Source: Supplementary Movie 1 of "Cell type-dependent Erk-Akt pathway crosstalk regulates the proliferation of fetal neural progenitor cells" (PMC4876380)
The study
The authors screen bioactive compounds on primary cultured fetal rat neural progenitor cells, using rat astrocytes as a control, and then test how inhibitors of Erk signalling affect these cells in culture and in the developing brain.

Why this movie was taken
To compare directly, by time-lapse, control cells and cells treated with an Erk signalling inhibitor. The cells are from E18 rat cortex ("Rat CX"), grown as a monolayer on laminin in medium with bFGF and EGF. Left panel: DMSO vehicle. Right panel: 3 µM U0126. Bright field, 20× objective, one image every 15 min for about 2.5 days, starting about 8 h after seeding, when the cells had attached. No fluorescent marker is described; the red marks on the cells are not explained and are probably a counting overlay. The caption says mitosis events are circled. Printed text gives the treatment, the number of cells and, later, the number of divisions. No clock or scale bar is visible in the first and last frames.

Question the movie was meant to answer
Does inhibiting Erk signalling change how often these cells divide, and if so, in which direction?

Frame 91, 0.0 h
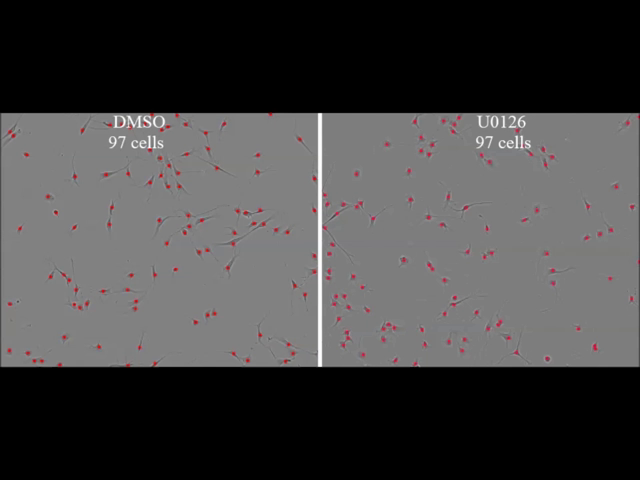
These are neural progenitors from E18 rat cortex, probably mixed with some young neurons, since neurogenesis is still under way at that age. Their integrins grip the laminin, while bFGF and EGF activate receptor tyrosine kinases that signal through Ras, Raf, MEK1/2 and Erk, alongside other branches such as PI3K-Akt. In many cell types, Erk raises cyclin D1 and carries cells through G1 into S phase, but strong or sustained Erk activity can instead favour arrest or differentiation. U0126 blocks MEK1/2 and so Erk activation, and the experiment asks whether these progenitors then divide less, more or just as often.

Both populations start at 97 marked cells, so later division counts can be compared directly. The cells have attached sparsely, with much open laminin between them, so crowding should not yet limit division. Many DMSO cells have already extended long, often bipolar processes. More of the U0126 cells are compact with short processes, though a few carry long branches. That could be an early effect of MEK inhibition on adhesion or process growth, or just a difference between fields; the time of drug addition is not given. Most cells look spread, as in interphase, and no division can be identified from this single frame.

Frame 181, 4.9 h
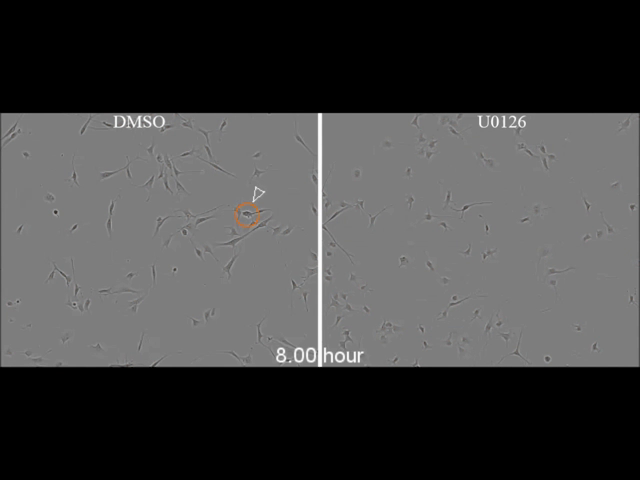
No biological time has visibly passed: the movie's clock reads 8.00 hour, evidently the first time point after seeding, and the cells in both cultures keep the same positions and processes. The earlier frames were a held starting count. The difference in shape therefore already existed at 8 h and did not develop during this interval.

With the counting marks gone, one circled DMSO progenitor shows a dense, thick body with a bright rim, and it still seems to hold a process. The authors circle mitoses, so it is probably entering or going through division, when progenitors typically loosen their adhesions and stiffen their actomyosin cortex to round up. Separated daughters cannot be made out yet. Other small, dark, compact cells are not circled and may be dying or poorly attached, so roundness alone does not prove mitosis.

No U0126 cell is circled, but one cell among 97 against none says nothing yet about Erk's effect on division.

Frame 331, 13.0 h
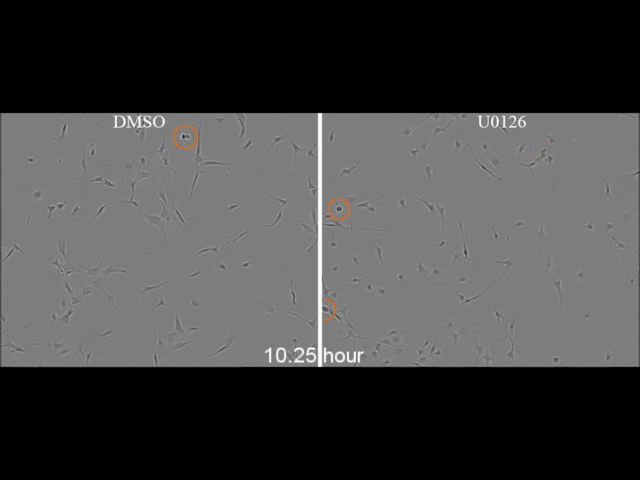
Progenitors in both cultures are now dividing, so MEK inhibition does not stop cells from completing mitosis. By the movie's clock 2.25 h have passed. The DMSO progenitor that looked dense at 8.00 h is two daughters by 8.25 h, and another, round at 9.00 h, is a pair by 9.25 h, so the actomyosin ring cleaves the cell within about one imaging interval. A third DMSO cell is a tight pair now. Under U0126, a daughter pair is marked at 8.50 h, a sphere at 9.75 h has divided by 10.00 h, and two more cells are circled now, one of them a smooth sphere with retracted processes.

Three control against four treated mitoses are too few to rank. Cells dividing this early probably passed the G1 checkpoint hours ago, so they may not yet show what Erk does there.

The clearer difference is in movement. DMSO cells rearrange so much within each 15 min that little of their pattern carries over to the next image, even after allowing for shifts of the field, whereas U0126 cells largely keep their layout throughout. Erk supports adhesion turnover and migration in other cells, which could explain this. Some U0126 cells are now long and slender, so their compact shape is not fixed.

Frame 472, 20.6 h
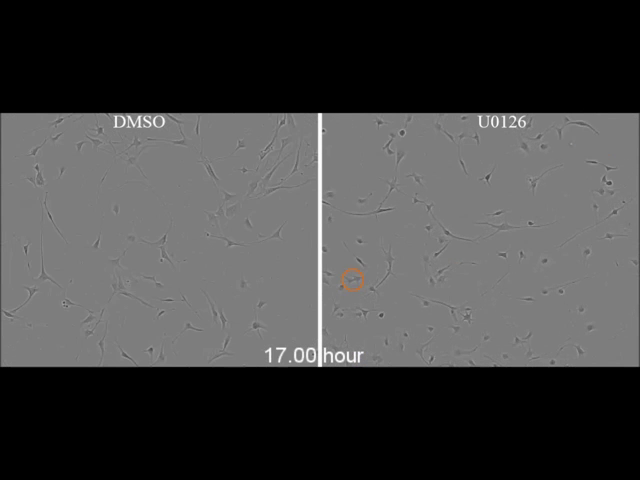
Division is now leaning toward the MEK-inhibited progenitors, the opposite of what a simple "Erk drives G1" model predicts. Over 6.75 h on the movie's clock, about fourteen treated cells are newly circled against five in DMSO. The U0126 culture shows three circled cells together at 10.50 h, two at 13.00 h, four at 15.00 h and one at 17.00 h; the DMSO culture shows single circled cells at 13.00 and 15.00 h and none at 17.00 h. With so few control mitoses, chance is still possible.

Slower mitosis could also raise the number seen at any one time, but one U0126 sphere at 10.25 h had become two daughters by 10.50 h, so cytokinesis is brisk. The pair circled at 17.00 h is already flat and spread, so daughters can re-adhere without normal Erk activation. Perhaps strong growth-factor-driven Erk restrains cycling here, and blocking MEK lifts that brake.

U0126 cells also rearrange and extend long processes, yet their layout still changes less between images than that of controls, so their lower motility persists. DMSO cells gather into aligned, elongated streams.

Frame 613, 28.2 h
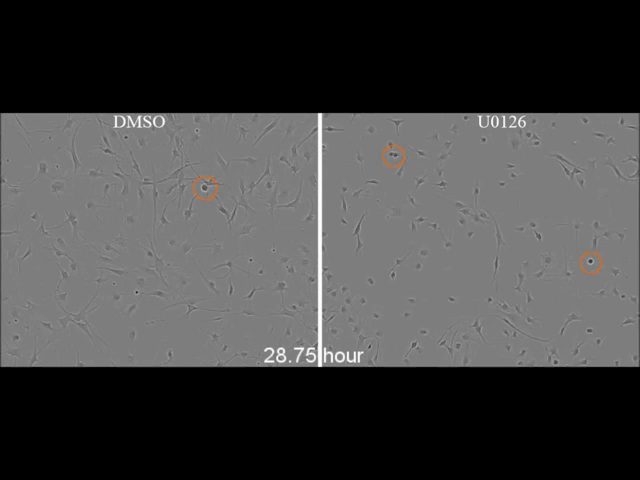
Both progenitor populations keep cycling, and the MEK-inhibited cells do so about twice as often per cell. Over these 11.75 h, about 49 treated cells are newly circled against 18 in DMSO, a lead too large and too consistent to put down easily to chance, although this is one field each. The pace is uneven: around 25 h there is a lull in which neither culture shows a circled cell, and single time points such as 24.75 and 26.75 h can even favour DMSO.

Neural progenitors generally take several hours to pass from S-phase entry to mitosis, so many cells dividing now probably made their G1 decision with the drug present. Their continued division suggests that MEK-Erk is not strictly required for S-phase entry here. PI3K-Akt may sustain it, since Akt stabilises cyclin D2 in mouse neural progenitors and its loss arrests them in G1 (PMC13260899), or the block may be incomplete.

Both fields look more populated. Many DMSO cells are broad, with overlapping processes forming a loose network, and they now rearrange no faster than treated cells. Most U0126 cells are small and separate, with short processes; long processes belong to a minority. Erk may promote spreading, or recent division may leave smaller cells.

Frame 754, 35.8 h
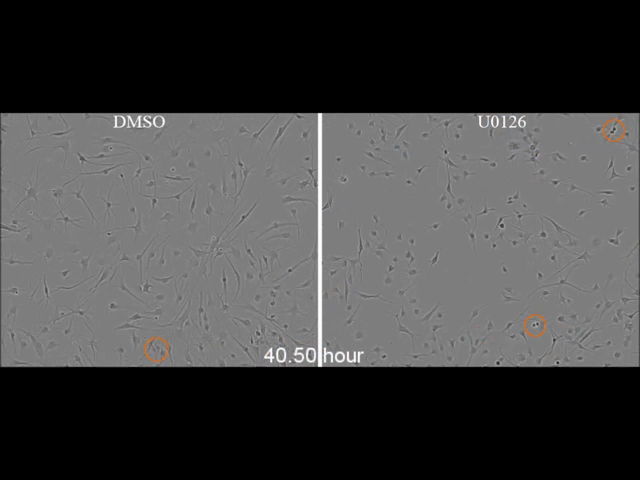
The MEK-inhibited progenitors keep dividing well ahead of controls. Over these 11.75 h, about 69 treated cells are newly circled against 25 in DMSO. Both totals have risen since the previous stretch of equal length, so controls are cycling too, and the excess per cell is again about twofold once the denser treated field is considered. Chance is now a weak explanation, although this remains one field each.

Such late divisions probably follow G1 decisions made without full Erk signalling. MEK inhibition may therefore keep more cells cycling or shorten G1, and their daughters would enlarge the cycling pool. Longer mitosis is unlikely to be the reason, because circled cells stay marked for the same two or so images in both cultures.

The DMSO cells increasingly form long, aligned, partly radiating arrays, and their layout now changes less between images than that of the treated cells, a reversal of the first hours. Controls are settling while many small, separate U0126 cells keep moving. Erk may favour elongation or differentiation over cycling, but shape alone does not show fate. One U0126 cell keeps long branches from 36.50 to 40.50 h while neighbours divide, so the treated population remains mixed.

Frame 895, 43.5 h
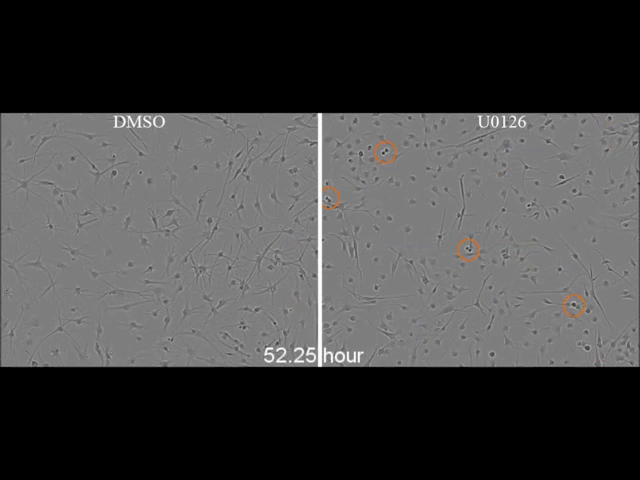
The gap in division widens, mainly because control divisions have become rarer while the MEK-inhibited progenitors keep cycling. Over these 11.75 h, about 67 treated cells are newly circled, almost unchanged from the previous stretch, against 13 in DMSO, about half as many as before. Both rounded cells and separated daughter pairs appear under U0126, so these cells are completing cytokinesis rather than stalling in mitosis.

The treated field now looks more crowded with small, compact cells. Having more cells that can divide would itself raise the count, so the difference per cell is nearer threefold than the fivefold of the raw numbers.

Many DMSO cells are now star-shaped with branching processes, and their earlier streams have loosened into a network that moves little. A few abrupt changes of the control layout, for example at 45.00 and 47.00 h, have no counterpart in the treated field; they may be gaps in the recording, which could hide a few control divisions. Full Erk signalling may be moving control cells out of the cycle toward differentiation, but without lineage markers this is a guess. A long bipolar U0126 cell persists from 46.50 to 52.25 h without visibly dividing, so the inhibitor does not keep every cell compact.

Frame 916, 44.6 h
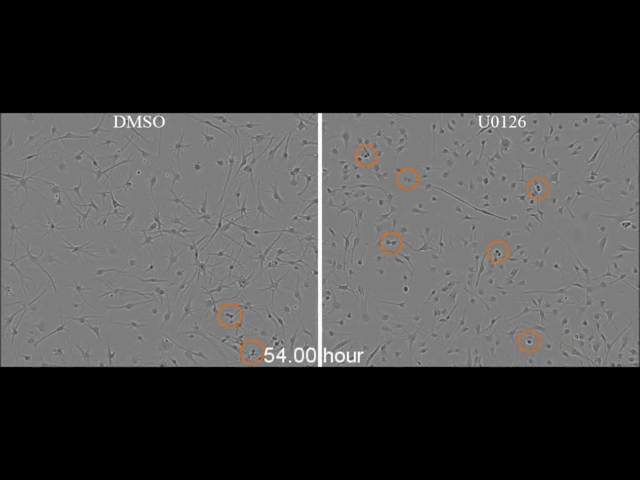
The MEK-inhibited progenitors are now entering mitosis in quick succession and also finishing it. Over these 1.75 h, following each circled cell so that none is counted twice gives roughly twenty under U0126 against three in DMSO. Several treated cells that were spheres at 53.75 h are daughter pairs by 54.00 h, and one of these pairs is already flattening back onto the laminin.

Both circled DMSO cells also go from rounded to paired between 53.75 and 54.00 h. Cleavage therefore takes a similar time in both cultures at this 15 min resolution, which weakens my earlier worry that slower mitosis inflates the treated counts. More frequent entry into mitosis fits better, through a shorter cycle, a larger cycling fraction, or both, helped by the now denser population.

The control cells remain mostly star-shaped or elongated, yet their late divisions show that not all have left the cycle. Full Erk signalling probably restrains cycling here without abolishing it.

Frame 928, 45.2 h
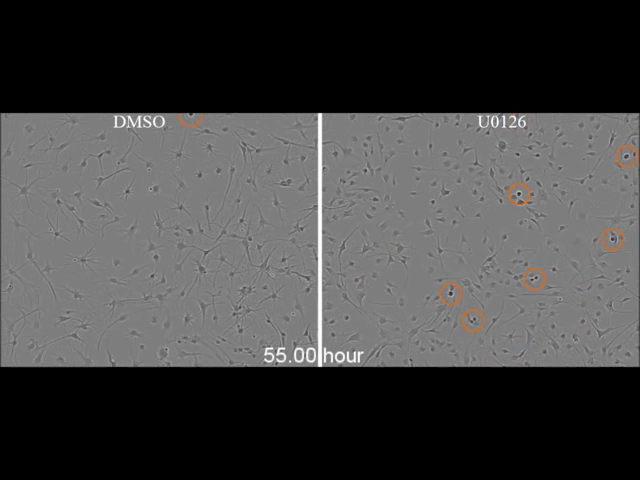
The MEK-inhibited progenitors keep dividing at a steady, high rate while control division remains rare. In this hour, eleven treated cells are newly circled against one in DMSO, close to the pace of the preceding 1.75 h. The treated field is denser, but nowhere near elevenfold, so its larger population cannot explain the whole gap; more cells per head are probably entering mitosis.

At least six treated cells pass from sphere to daughter pair within one 15 min interval. One was already round at 54.00 h, still round at 54.25 h, and by 54.50 h had daughters spreading pale and flat on the laminin. Neither cleavage nor re-adhesion therefore seems to need normal MEK-Erk activity.

A long bipolar treated cell draws in its processes between 54.00 and 54.50 h to become a short, thick spindle, without visibly rounding to divide. This rapid contraction suggests a motile cell with dynamic processes, so elongation need not mean stable differentiation. Control cells largely keep their star-shaped network.

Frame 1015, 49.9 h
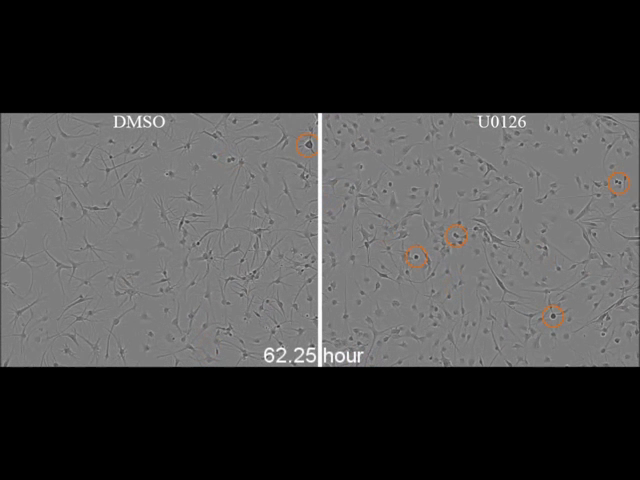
Progenitors under MEK inhibition still divide more often than controls, but both the pace and the gap have dropped since the last hour. Over these 7.25 h, about 37 treated cells are newly circled against twelve in DMSO, roughly five per hour against fewer than two. Division fluctuates, so the preceding hour was a short burst. Because the treated field is clearly more crowded, the excess per cell in this interval is only about twofold.

The treated culture contains both spheres and daughter pairs at 62.25 h, so these cells still complete division after two days without visible exhaustion. A DMSO daughter pair at 61.00 h looks bulkier than most treated pairs, perhaps because slower-cycling cells grow longer between divisions.

Many star-shaped DMSO cells keep their places and branches, while treated cells keep rearranging. Some treated cells stay long and bipolar among compact neighbours, so the inhibitor favours proliferation without making the population uniform.

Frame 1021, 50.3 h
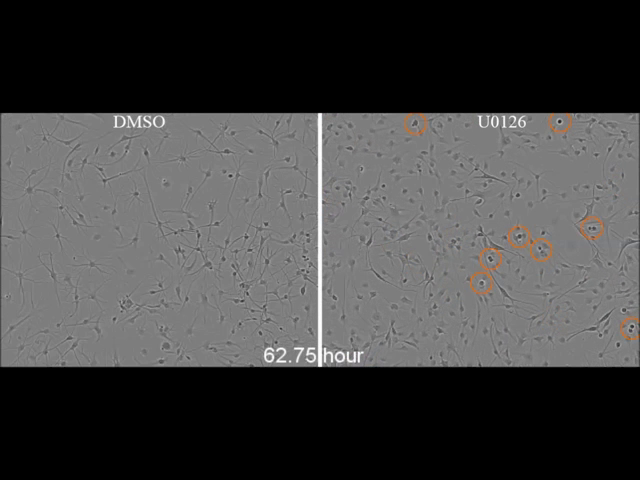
The MEK-inhibited progenitors are in another burst of division: over these 30 min, eight treated cells are newly circled and no new control cell is. I would not turn so short a burst into a rate, but such bursts help explain why the gap between the cultures varies with the sampling window.

Treated cells also still finish what they start. Two cells that were spheres at 62.25 h are daughter pairs at 62.50 h, and the rounded cells circled at 62.50 h are pairs by 62.75 h, so cytokinesis remains within about one imaging interval. Several of these mitoses lie close together; the cells may be recent relatives, although lineage was not followed here and neighbours can also divide together by chance.

The one circled DMSO cell goes from dense to paler and flatter by 62.50 h, consistent with daughters re-spreading. Between 62.50 and 62.75 h the control network then takes on a different arrangement, while the treated field changes as usual. No simple shift of the field brings the old arrangement back, and the difference is as large as this slow network normally builds up over two hours or more. A gap in the control recording or a disturbance of that culture is therefore more likely than sudden migration, and the circled cell's later absence tells us little.

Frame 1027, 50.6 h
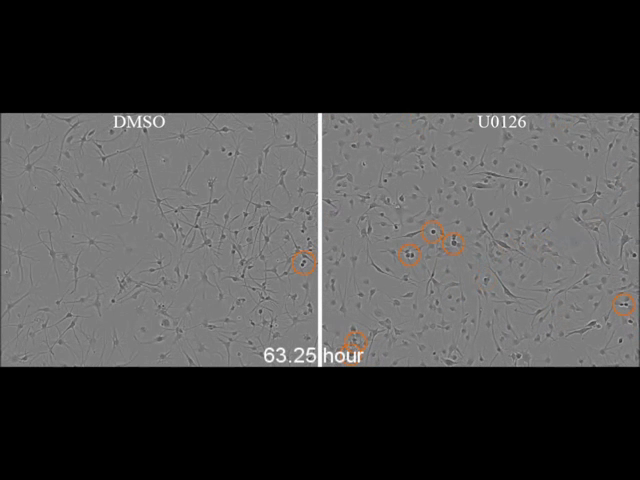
The MEK-inhibited progenitors keep entering mitosis in the same burst: six treated cells are newly circled in these 30 min, against one in DMSO. One treated cell became a dark sphere by 63.00 h and is still round at 63.25 h, when it is first circled. The circles therefore do not mark exact entry into mitosis, and rounding can outlast one 15 min interval. That pause probably includes chromosome alignment and the spindle checkpoint.

Cleavage comes quickly afterwards in both conditions. The treated sphere circled near the edge at 63.00 h is a daughter pair by 63.25 h, and so is the lone rounded DMSO cell, which again puts the difference mainly in how many cells enter mitosis. The control division also shows that a few progenitors remain in cycle with Erk signalling intact.

At 63.00 h the whole DMSO field is displaced by about a tenth of its height, but its cells keep the same arrangement and branches through 63.25 h. This is a shift of the field, not migration, and it shows how stable the star-shaped network is over 15 min.

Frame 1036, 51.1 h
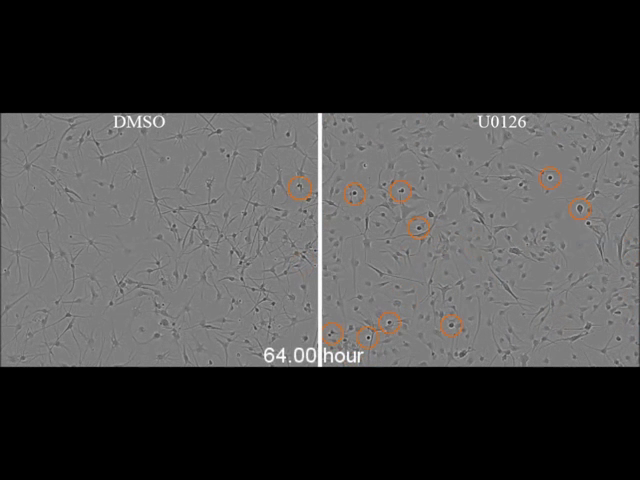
The MEK-inhibited progenitors sustain their burst: in these 45 min, twelve treated cells are newly circled against one in DMSO. Added to my two previous tallies, that makes about 26 against two over 1.75 h, so the excess is hard to explain by chance or by the denser treated field. Eight of the twelve appear together at 64.00 h, mostly as spheres, and are scattered across the field. In a population this large a coincidence of that size is expected now and then, so it does not show that the cells share cycle timing.

Two treated spheres at 63.50 h are daughter pairs by 63.75 h. One of these pairs is no longer compact by 64.00 h; its daughters have probably flattened back onto the laminin. Dividing and re-spreading therefore still take well under an hour without normal Erk signalling.

The DMSO cell is round at 63.75 h and irregular by 64.00 h, probably separating daughters. Its star-shaped neighbours keep their places and branches, consistent with most having slowed or left the cycle.

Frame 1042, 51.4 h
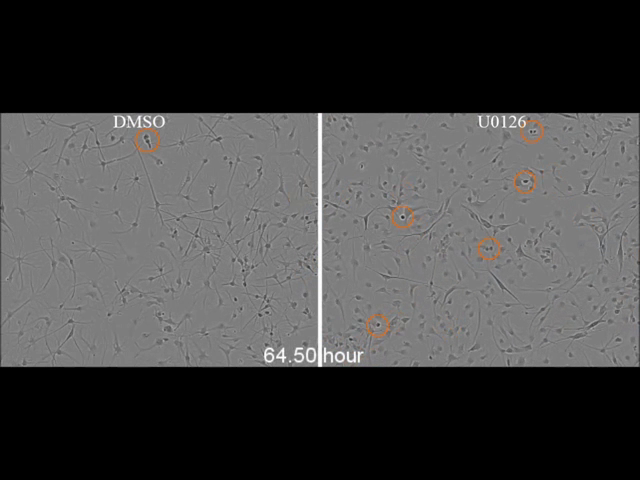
The MEK-inhibited progenitors that were round at 64.00 h now complete division almost together. At least five spheres are daughter pairs by 64.25 h, and by 64.50 h these pairs are no longer compact or circled, probably because the daughters have flattened onto the laminin. Cells that round up in the same interval are bound to cleave together when mitosis is this short, so their joint cleavage adds no evidence that whole cycles are aligned. New entries fall to five in these 30 min: one newly rounded cell is paired by 64.50 h, and another, a sphere by 64.25 h, is circled while still round.

One DMSO progenitor also divides. A pale, flat body at 64.00 h has drawn in to a dense, tapered cell at 64.25 h and is two closely apposed bodies by 64.50 h. The long processes beside it were already there at 64.00 h and belong to neighbours, but one daughter carries a short, thick tail, so this cell divides without rounding fully. Its star-shaped neighbours otherwise stay put. Entry still favours the treated culture, while cleavage again takes about one imaging interval in both.

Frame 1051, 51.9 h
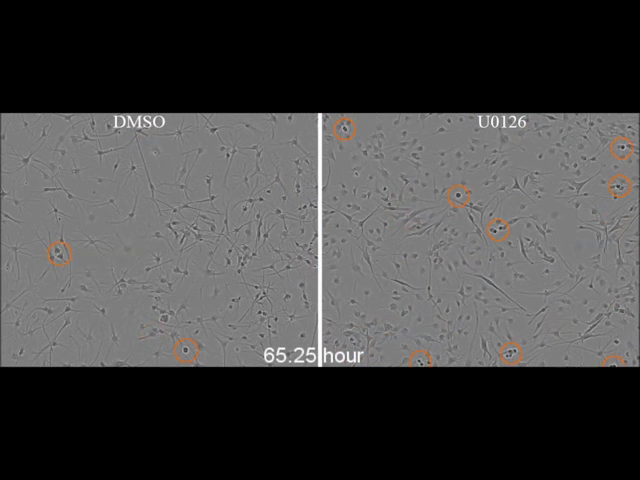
The MEK-inhibited progenitors enter a fresh run of divisions: newly circled treated cells number one at 64.75 h, five at 65.00 h and three at 65.25 h. Two treated spheres near the edge become daughter pairs in successive 15 min steps, and the earlier pair is no longer compact or circled by 65.25 h, probably because its daughters have re-spread.

Control progenitors are also busier than before, with three new divisions in these 45 min. One begins at 64.50 h as a pale, flat cell lying between two slender, process-bearing neighbours. It condenses into a thick, tapered spindle at 64.75 h, is a dark sphere at 65.00 h and a pair at 65.25 h, while both neighbours keep their bodies and processes. Here the flat cell divides and the slender ones beside it do not, which suggests that a flat subpopulation keeps cycling among the branched cells.

The gap, nine against three, is below threefold per cell once the denser treated field is considered. Intact Erk signalling probably lowers the chance or speed of cycling without removing these cells' capacity to divide.

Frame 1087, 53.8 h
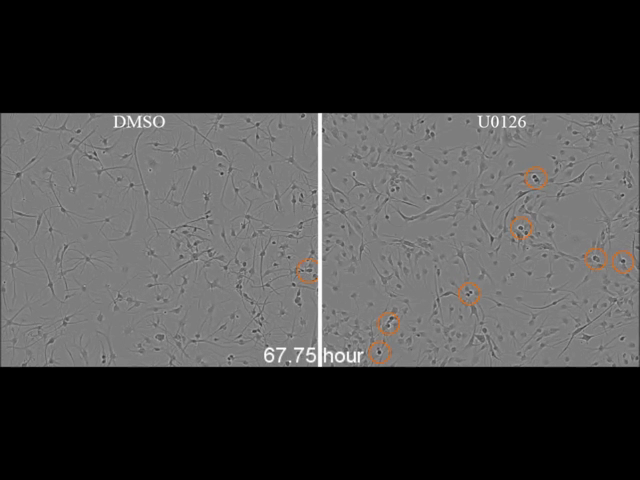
The MEK-inhibited progenitors continue to divide at a high but fluctuating pace. Over these 2.5 h about 28 treated cells are newly circled against seven in DMSO, and because the treated field is about twice as dense, the excess per cell is roughly twofold. The cultures even tie at 66.25 h, with two circled cells each, so short windows can still mislead.

Completion remains intact: two treated spheres at 67.50 h are daughter pairs by 67.75 h, and another, still uncircled as a sphere at 65.75 h, is a pair by 66.25 h. The extra divisions therefore yield more progeny rather than stalled mitoses.

Most star-shaped control cells keep their branches while a minority of the culture divides. Under U0126, slender cells gather into a loose row and keep long processes without visibly rounding, so the cells probably differ in cycling state or lineage, and inhibition does not push all of them into mitosis.

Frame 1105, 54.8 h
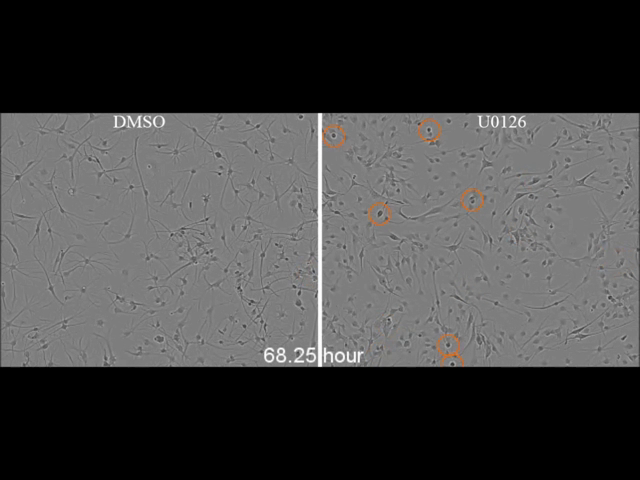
The MEK-inhibited progenitors pass from one group of mitoses straight into another: over 30 min on the movie's clock, six treated cells are newly circled (one at 68.00 h, five at 68.25 h) and no new control cell is. As before, so short a window shows a burst, not a rate, but entry into mitosis is clearly not running down late in the movie.

The preceding mitoses finish at different speeds. One treated daughter pair, compact at 67.75 h, is no longer recognisable by 68.00 h, probably because both daughters flattened onto the laminin. Another group stays compact at 68.00 h and only later spreads, with one small dark body left at 68.25 h. Re-adhesion therefore varies from cell to cell, perhaps with how quickly integrin contacts re-form.

The DMSO pair at the edge shows two separated bodies at 68.00 h and is uncircled by 68.25 h, consistent with normal completion. Its star-shaped neighbours keep their branches, while a multipolar treated cell remodels its processes without rounding.

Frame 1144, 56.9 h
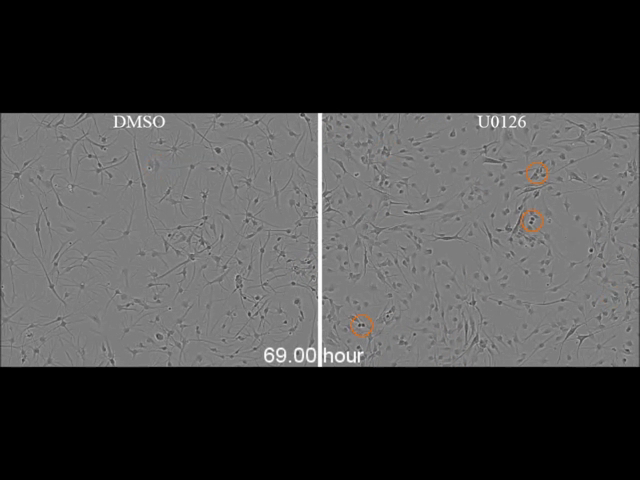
The MEK-inhibited progenitors are completing one group of mitoses while a smaller one follows. Over 45 min on the movie's clock, two treated cells are newly circled at 68.50 h, three at 68.75 h and none at 69.00 h, so this burst is ebbing, at least briefly.

The treated cells cleave and re-attach quickly. A dark, oval cell at 68.25 h is a daughter pair at 68.50 h and no longer compact by 68.75 h; a nearby sphere follows the same course one interval later. Their daughters probably re-formed laminin contacts within about 15 min.

One control progenitor divides as well. Before mitosis it is so flat that only a faint pale patch shows between its branched neighbours. At 68.50 h it has drawn up into a large, bright-rimmed sphere, at 68.75 h it is two pale daughters side by side, and by 69.00 h both are spreading out thin again. So a very flat, unbranched control cell is still in cycle, and its bulky daughters re-adhere as fast as the treated ones. Its star-shaped neighbours do not change.

A multipolar treated cell meanwhile becomes a slender spindle without rounding, so such shape changes are probably motility-related remodelling rather than stable fate.

